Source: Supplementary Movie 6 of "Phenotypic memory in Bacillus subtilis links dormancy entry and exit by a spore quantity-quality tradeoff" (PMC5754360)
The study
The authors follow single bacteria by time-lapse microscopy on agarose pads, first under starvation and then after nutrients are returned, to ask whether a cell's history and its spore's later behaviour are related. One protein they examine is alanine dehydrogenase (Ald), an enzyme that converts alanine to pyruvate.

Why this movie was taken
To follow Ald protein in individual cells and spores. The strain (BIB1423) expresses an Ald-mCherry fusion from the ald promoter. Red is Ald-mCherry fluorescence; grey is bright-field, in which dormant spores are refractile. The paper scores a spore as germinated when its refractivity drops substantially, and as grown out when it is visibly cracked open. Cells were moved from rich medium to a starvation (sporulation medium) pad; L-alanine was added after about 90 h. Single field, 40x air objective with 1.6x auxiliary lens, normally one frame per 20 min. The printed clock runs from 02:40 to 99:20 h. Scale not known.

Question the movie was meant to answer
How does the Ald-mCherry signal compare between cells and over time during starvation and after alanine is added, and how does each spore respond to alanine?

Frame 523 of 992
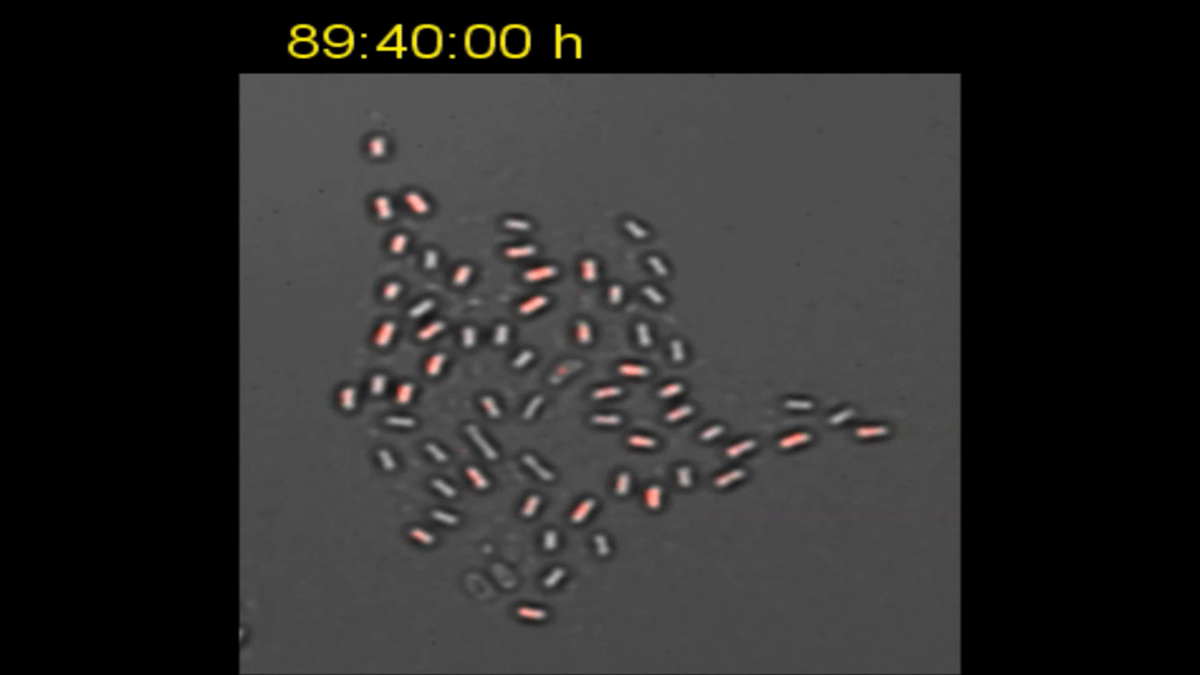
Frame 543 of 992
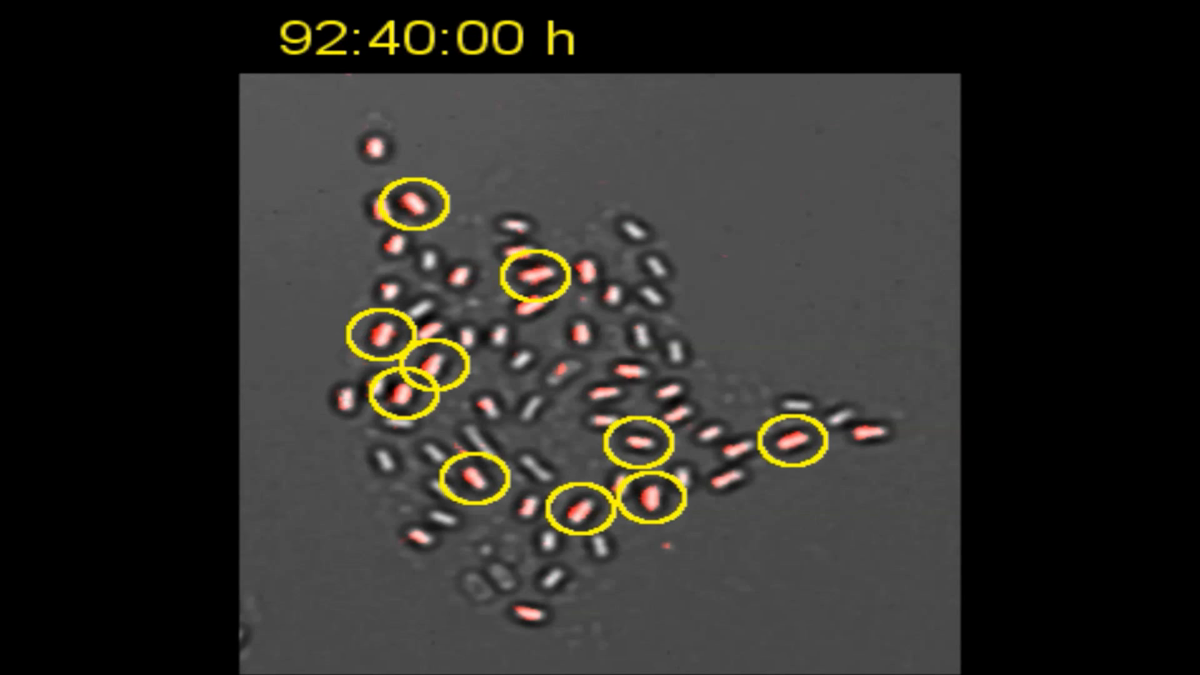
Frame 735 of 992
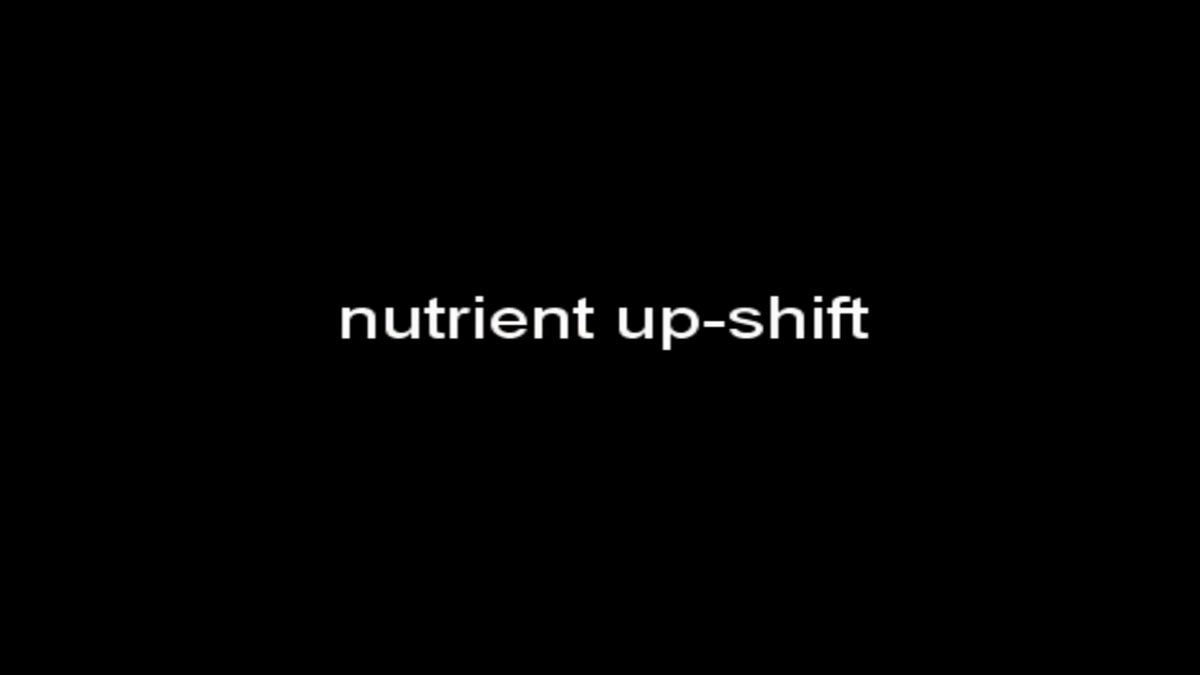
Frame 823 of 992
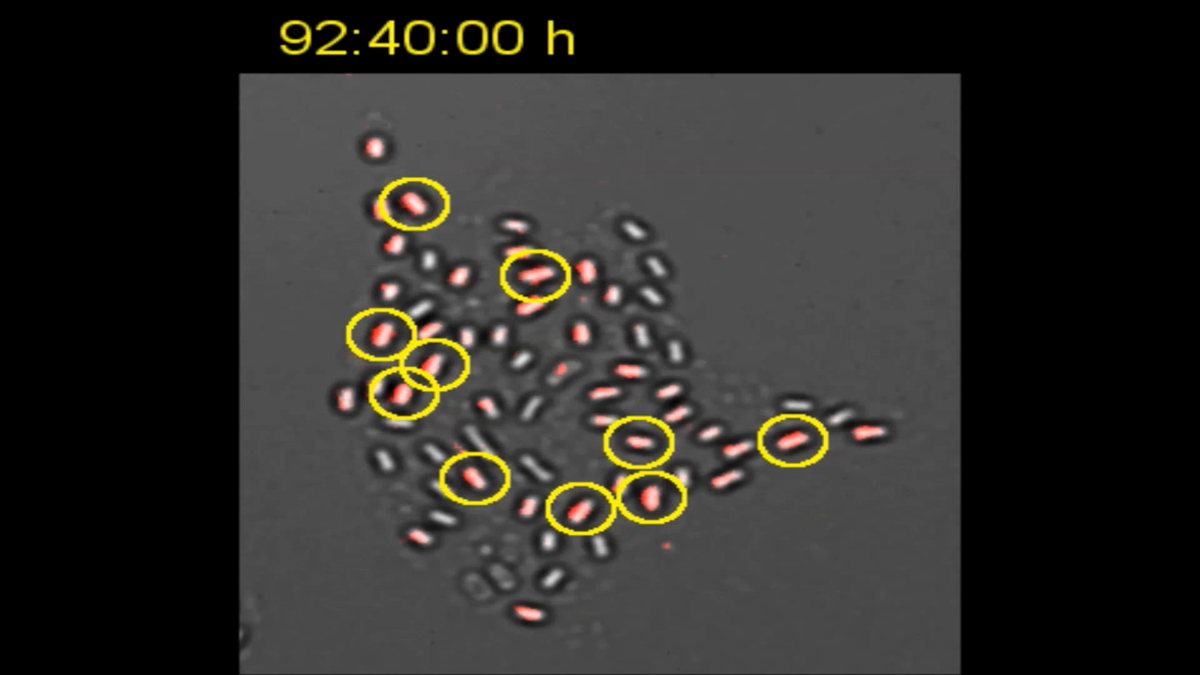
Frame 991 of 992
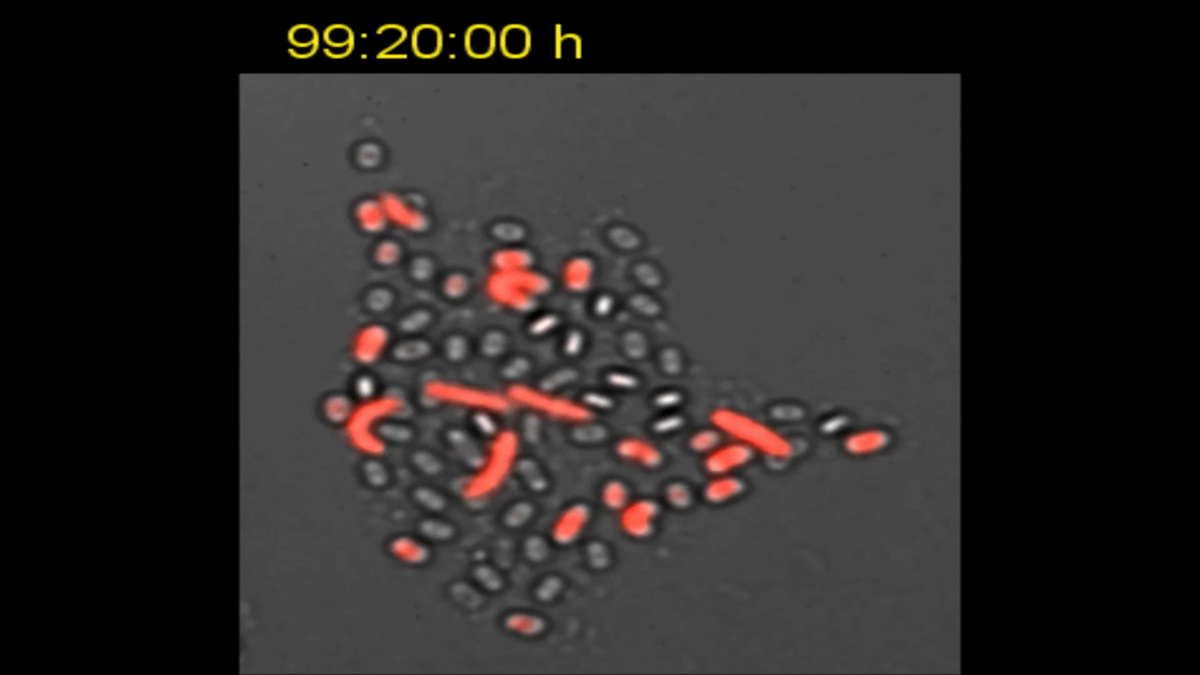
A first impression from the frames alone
Alanine-refractory spores cluster in space and include Ald-tinted spores. Ten of 62 spores are still refractile at 99:20. By my earlier count, seven of them lie together right of centre, and several are clearly Ald-tinted. Neighbours a few spore-lengths away germinated hours earlier. In other work such superdormancy is often linked to low germinant-receptor levels. Local clustering suggests inherited receptor level, a shared mother-cell history or poorer local alanine access (all inference). High Ald evidently does not ensure germination.

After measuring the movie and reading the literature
Spores ignoring alanine group loosely, cause unknown
In one colony, ten of 62 bacterial spores stayed dormant for nearly seven hours after alanine was added; seven lie in one loose, borderline-significant group, and both of the sister pairs that could be traced there split, one spore germinating and the other not.

What is missing comes first: germinant receptors were not measured, no second stimulus was given, and clustering could not be tested over many colonies. The cause of dormancy here is therefore untested.

What is seen: when alanine arrived, most spores lost their bright look at once. Of 62 refractile spores, 22 were still bright in the first frame afterwards and ten at 99:20. The classes are well separated, so the first reader's count holds. Seven of the ten lie right of centre.

Is that a cluster? Weakly. Of seven correlated permutation statistics, four reach p<0.05 and three do not (0.061, 0.063, 0.24). Dropping two close neighbours removes significance, and the 22 spores bright in the first frame are not clustered. Eight of 15 spores in the group's circle germinated. Yet the effect persists within early/late strata, and the refractory spores lie nearer the colony centre (p=0.025), so a positional influence stays open at about 25%. Movie 2 shows no clustering; part of a Δald colony in Movie 4 shows neighbour joins without compactness. Both rest on a threshold that failed its control in the main movie.

Ald tint is real in some: spores 20 and 36 rank 60th and 57th of 62. Overall the ten do not differ from the rest (p=0.26), though they exceed stalled germinated spores (p=0.03) and fall below outgrowers. High Ald does not ensure germination. Seven of the ten are securely early; two more sit on the border at a focus disturbance.

Shared descent was checked by tracing six spores by eye. Four refractory ones span three of the four branches of the early chain. Both sister pairs are discordant: 39 stayed dormant while 48 germinated; 46 stayed dormant while 55 germinated and grew out. Against this, 36 and 39 are close kin, and six of the ten were not traced. By eye the sisters' forespores appear within an hour or two, but the tracker dates 55 to 21.0 h against 15.7 h for 46, across that focus disturbance.

The best reading, about 60%, is ordinary superdormancy varying from spore to spore. The source paper already reports >90% germination, and its Fig. 8 for this strain shows Ald and outgrowth, not ungerminated spores. Its Fig. 3b has early spores reaching about 100% at high alanine, but with another strain, and the dose here is unknown. I did not open the Supplementary Information PDF. What is new is two discordant sister pairs in one colony, too few to generalise.

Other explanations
1. Inherited receptor level or shared lineage as main cause: about 8%. Against: three branches, 2 of 2 sister pairs discordant. For: 36 and 39 are close kin. Only 4 of 10 refractory spores were traced; 16, 20, 28, 37, 43, 47 were not, and no permutation test on the pedigree was possible with six spores.
2. Position: local alanine access at the shift, or local conditions during sporulation: about 25%. For: nearer the centre, borderline clustering, weak adjacency in one Movie 4 colony. Against: 8 of 15 spores inside the group germinated. Local delivery and later re-stimulation were not tested.
3. Artefact (focus, frozen frames, scaling): about 2% for the refractory class, given steady, separated brightness classes.
4. High Ald hinders germination: about 5%. Against: p=0.26 overall, and Ald-rich spores grew out. For: refractory spores are Ald-richer than stalled germinated spores (p=0.03), explicable by their mostly early formation.

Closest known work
Opened: PMC5754360 (source; keyword passages and three figures). Same movie and strain; it already gives incomplete germination, the Ald/outgrowth link and the early/late comparison. Left as new: which 10 of 62 spores stayed dormant here, their borderline grouping, and two discordant sister pairs.
Not opened, seen only as search openings: PMC3994143, B. subtilis superdormant spores as a small subpopulation and their germination protein levels in bulk, no positions or lineage in the opening; PMC5429633, stochastic germination and interactions in Streptomyces spores, another organism; PMC7352945, kinA overexpression delays germination. With only three searches and no outside paper opened, absence of earlier sister-spore work is not established.

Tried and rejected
Kinship as the whole explanation (2 of 2 sister pairs discordant). Crowding (4-neighbour spacing 44.6 vs 47.3 px, p=0.41). Ald difference from all other spores (p=0.26). Early formation alone as the reason for clustering (stratified p 0.006-0.073). Adaptive threshold of a check for late frames: in the main movie it gives 19, 25 and 42 instead of 16, 12 and 10, so it failed its own positive control there, and the main-movie, late Movie 1 and Movie 4 WT rows are discarded; the Movie 2 and Δald rows were checked only by eye on one overlay. Movie 3 (liquid-made, scattered spores) still has bright spores at 7 h by eye, so a colony neighbourhood is not required.

